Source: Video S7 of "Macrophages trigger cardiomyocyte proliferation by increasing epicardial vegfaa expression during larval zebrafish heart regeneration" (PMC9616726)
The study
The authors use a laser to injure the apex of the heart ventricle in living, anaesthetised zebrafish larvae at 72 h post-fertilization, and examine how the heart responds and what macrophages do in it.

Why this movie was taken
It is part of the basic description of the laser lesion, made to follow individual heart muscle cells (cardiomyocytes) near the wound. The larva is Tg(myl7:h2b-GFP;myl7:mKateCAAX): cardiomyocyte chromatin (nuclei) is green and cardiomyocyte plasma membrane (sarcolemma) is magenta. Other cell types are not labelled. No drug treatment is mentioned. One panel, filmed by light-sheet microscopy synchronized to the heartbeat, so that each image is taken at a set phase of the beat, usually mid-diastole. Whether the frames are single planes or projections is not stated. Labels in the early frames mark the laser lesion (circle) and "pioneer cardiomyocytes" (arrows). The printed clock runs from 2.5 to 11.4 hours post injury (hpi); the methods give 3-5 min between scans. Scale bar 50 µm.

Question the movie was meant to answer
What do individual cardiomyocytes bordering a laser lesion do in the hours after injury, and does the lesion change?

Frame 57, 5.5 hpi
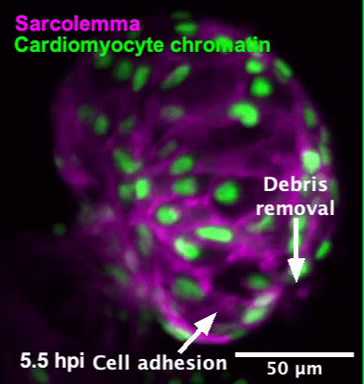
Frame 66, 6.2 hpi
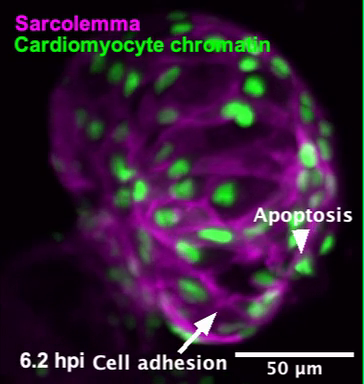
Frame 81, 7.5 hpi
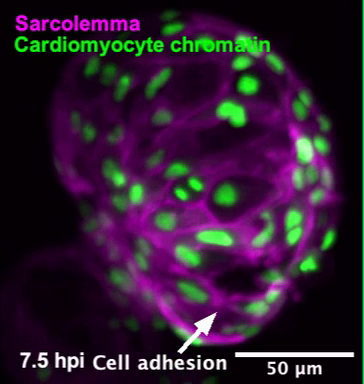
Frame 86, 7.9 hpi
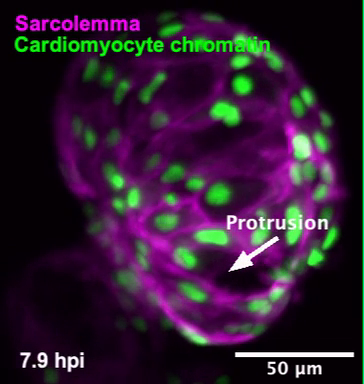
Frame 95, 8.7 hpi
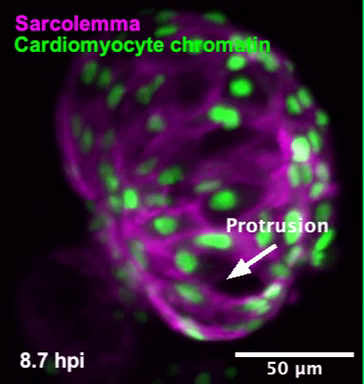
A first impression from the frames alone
A dying cardiomyocyte leaves the wall with its nucleus whole, slides along the outer face, and only then fragments. Seen: the nucleus is compact and angular by 5.7 hpi, lies outside the wall's sarcolemma by about 6.8, moves next to a spindle-shaped nucleus by 7.9-8.3, and breaks into clumps at 8.3-8.7 hpi. The adjoining wall shows no new hole as it goes. Known: epithelia expel dying cells while keeping the sheet sealed. Inference: a beating muscle may do something similar, outward and away from the blood, which would keep debris out of the circulation. Pulling by a phagocyte could produce the same path.

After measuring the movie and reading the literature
Dying heart cell shifts outward, then its nucleus shatters
In one larval fish heart, one dying muscle cell that was already at the outer rim of a laser wound lost its membrane signal, shifted about 3 micrometres outward with its nucleus in one piece, and only later broke up; why it moved was not tested.

What could not be tested comes first. This larva has no macrophage marker, no reporter in neighbouring cells and no depth data, and the sequence was followed in one nucleus in one larva. It did not repeat in the four other movies opened. So why the cell moved, and whether dying cells favour the outward route, are open.

What is seen is a slow death on the flank of a laser wound. From about 5.7 to 8.3 hpi the nucleus is compact and whole. The magenta signal around it fades while a neighbour's does not change. Its distance from the inner muscle strip grows from about 3.5 to 7 µm, and at 7.5-8.2 hpi it moves close to a spindle-shaped nucleus. At about 8.4 hpi it turns lobed, then breaks into dots, and is nearly gone by 10 hpi. The strip beneath thins somewhat but no gap opens: its weakest point reads 54-82, where the known lesion reads 6-26. The order "outside and whole first, fragments later" holds for this cell.

The claim that it began within the muscle layer does not hold. It is already 4-5 µm outside the inner strip in the first frames. Video S3, apparently the same larva, shows it at the outer silhouette from 1.3 hpi with no outward trend until about 4.7 hpi. The net gain is only 2-3 µm. A cut at frame 57 and a label hide part of the transition. An outer-rim cell losing its membrane and working loose fits better than a cell crossing the wall; dying in place remains possible.

A dim red body accompanies the nucleus on its outer side, and green appears there when the nucleus fragments. That suggests a scavenger cell. But the body enlarges exactly at the cut, it then shrinks, and the green rise is uneven, so a swollen corpse is as good a reading.

The paper already reports the general phenomenon: necrotic cells squeezed into the pericardial cavity (Figure S2B, Video S4), and expulsion of dead cardiomyocytes in the Discussion. Figure S2A appears to show this nucleus condensing, but Figures 2, 3 and S2 do not show its later fate. Outward extrusion of heart muscle cells is also known in klf2 and llgl1 mutants. What remains new is small: one apoptotic cell, hours later than the published necrotic case, that shifts out before it fragments. A useful test is the same imaging in depth, with a macrophage marker, in larvae with and without macrophages.

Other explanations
1. Death in place at the outer rim, with membrane loss (about 0.3). For: checks put it outside the inner strip and at the silhouette from the first frames. Against: 3.4 µm outward and the approach to the spindle nucleus within one stretch.
2. Autonomous detachment, then secondary lysis: the dim body is its own swollen cytoplasm and the late green disc leaked chromatin (about 0.3). For: body stays attached and green appears at fragmentation. Against: body first lies low, at the debris site.
3. Pulling by a phagocyte (about 0.25). For: nucleus and dim body move together. Against: no marker; the body's appearance coincides with the cut; the paper's expelled PI+ cell left without macrophage contact.
4. Passive expulsion by the heartbeat (not separable). For: authors suggest it; klf2-mutant extrusion needs contractility. Against: no test here.
5. Splice or projection artefact for the whole sequence (under 0.1). For: cut at frame 57. Against: red loss, outward move and fragmentation each continue after it.

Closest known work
Nearest, opened: PMC9616726 (source). Same: dead cardiomyocytes expelled outward in this model. Differs: its shown case is PI+ necrotic, 1-2 hpi. Left as new: one apoptotic cell, at 6-9 hpi, shifting outward whole before fragmenting.
PMC6329608 (klf2; opened, passages): abluminal cardiomyocyte extrusion needing contractility. Differs: mutants, no injury.
PMC11234374 (llgl1; opened, passages): apical extrusion into the pericardial cavity, a few also in wild type. Differs: no wound.
PMC8601713 (same laser model; opened, passages): nothing on extrusion in the passages returned.
PMC8216718 (snai1b; abstract only): extrusion away from the lumen.
PMC6925126 (Drosophila wounded epithelium; abstract only): dying cells extruded after injury.
PMC3819623 (laser ablation; abstract opening only).
Herrgen 2014 (cited by the source, not opened): apoptotic extrusion in neuroepithelium.

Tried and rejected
- Cut at frame 57 as cause of everything: rejected, since changes continue after it. It does weaken the dim body's arrival time.
- Red dimming as cause: rejected, since the spindle nucleus's red/green is steady.
- Hand-set outward axis: replaced by a traced strip, which gave the same distances.
- Early outward movement in S3: looked for, not found (first point, frame 17, was a mis-detection).
- Condensation from the area drop (300 to 199 px): not used, spans the cut.
- "No visible nucleus" in the dim body: dropped as evidence, since only cardiomyocyte nuclei are labelled.
- Outer red at +10..14 px falls from 38-67 to 9-12 and then rises to about 20 by frames 87-91: not explained.
- Automatic halo and disc segmentation outside frames 57-84 picked up nuclear edges; fixed sector used instead.
- Tracking after frame 97 merged two nuclei: discarded.
- Another outward debris event (frames 46-54): origin unclear, not counted.
- S5 and S6: not testable. PMC6219709: not in the open collection.

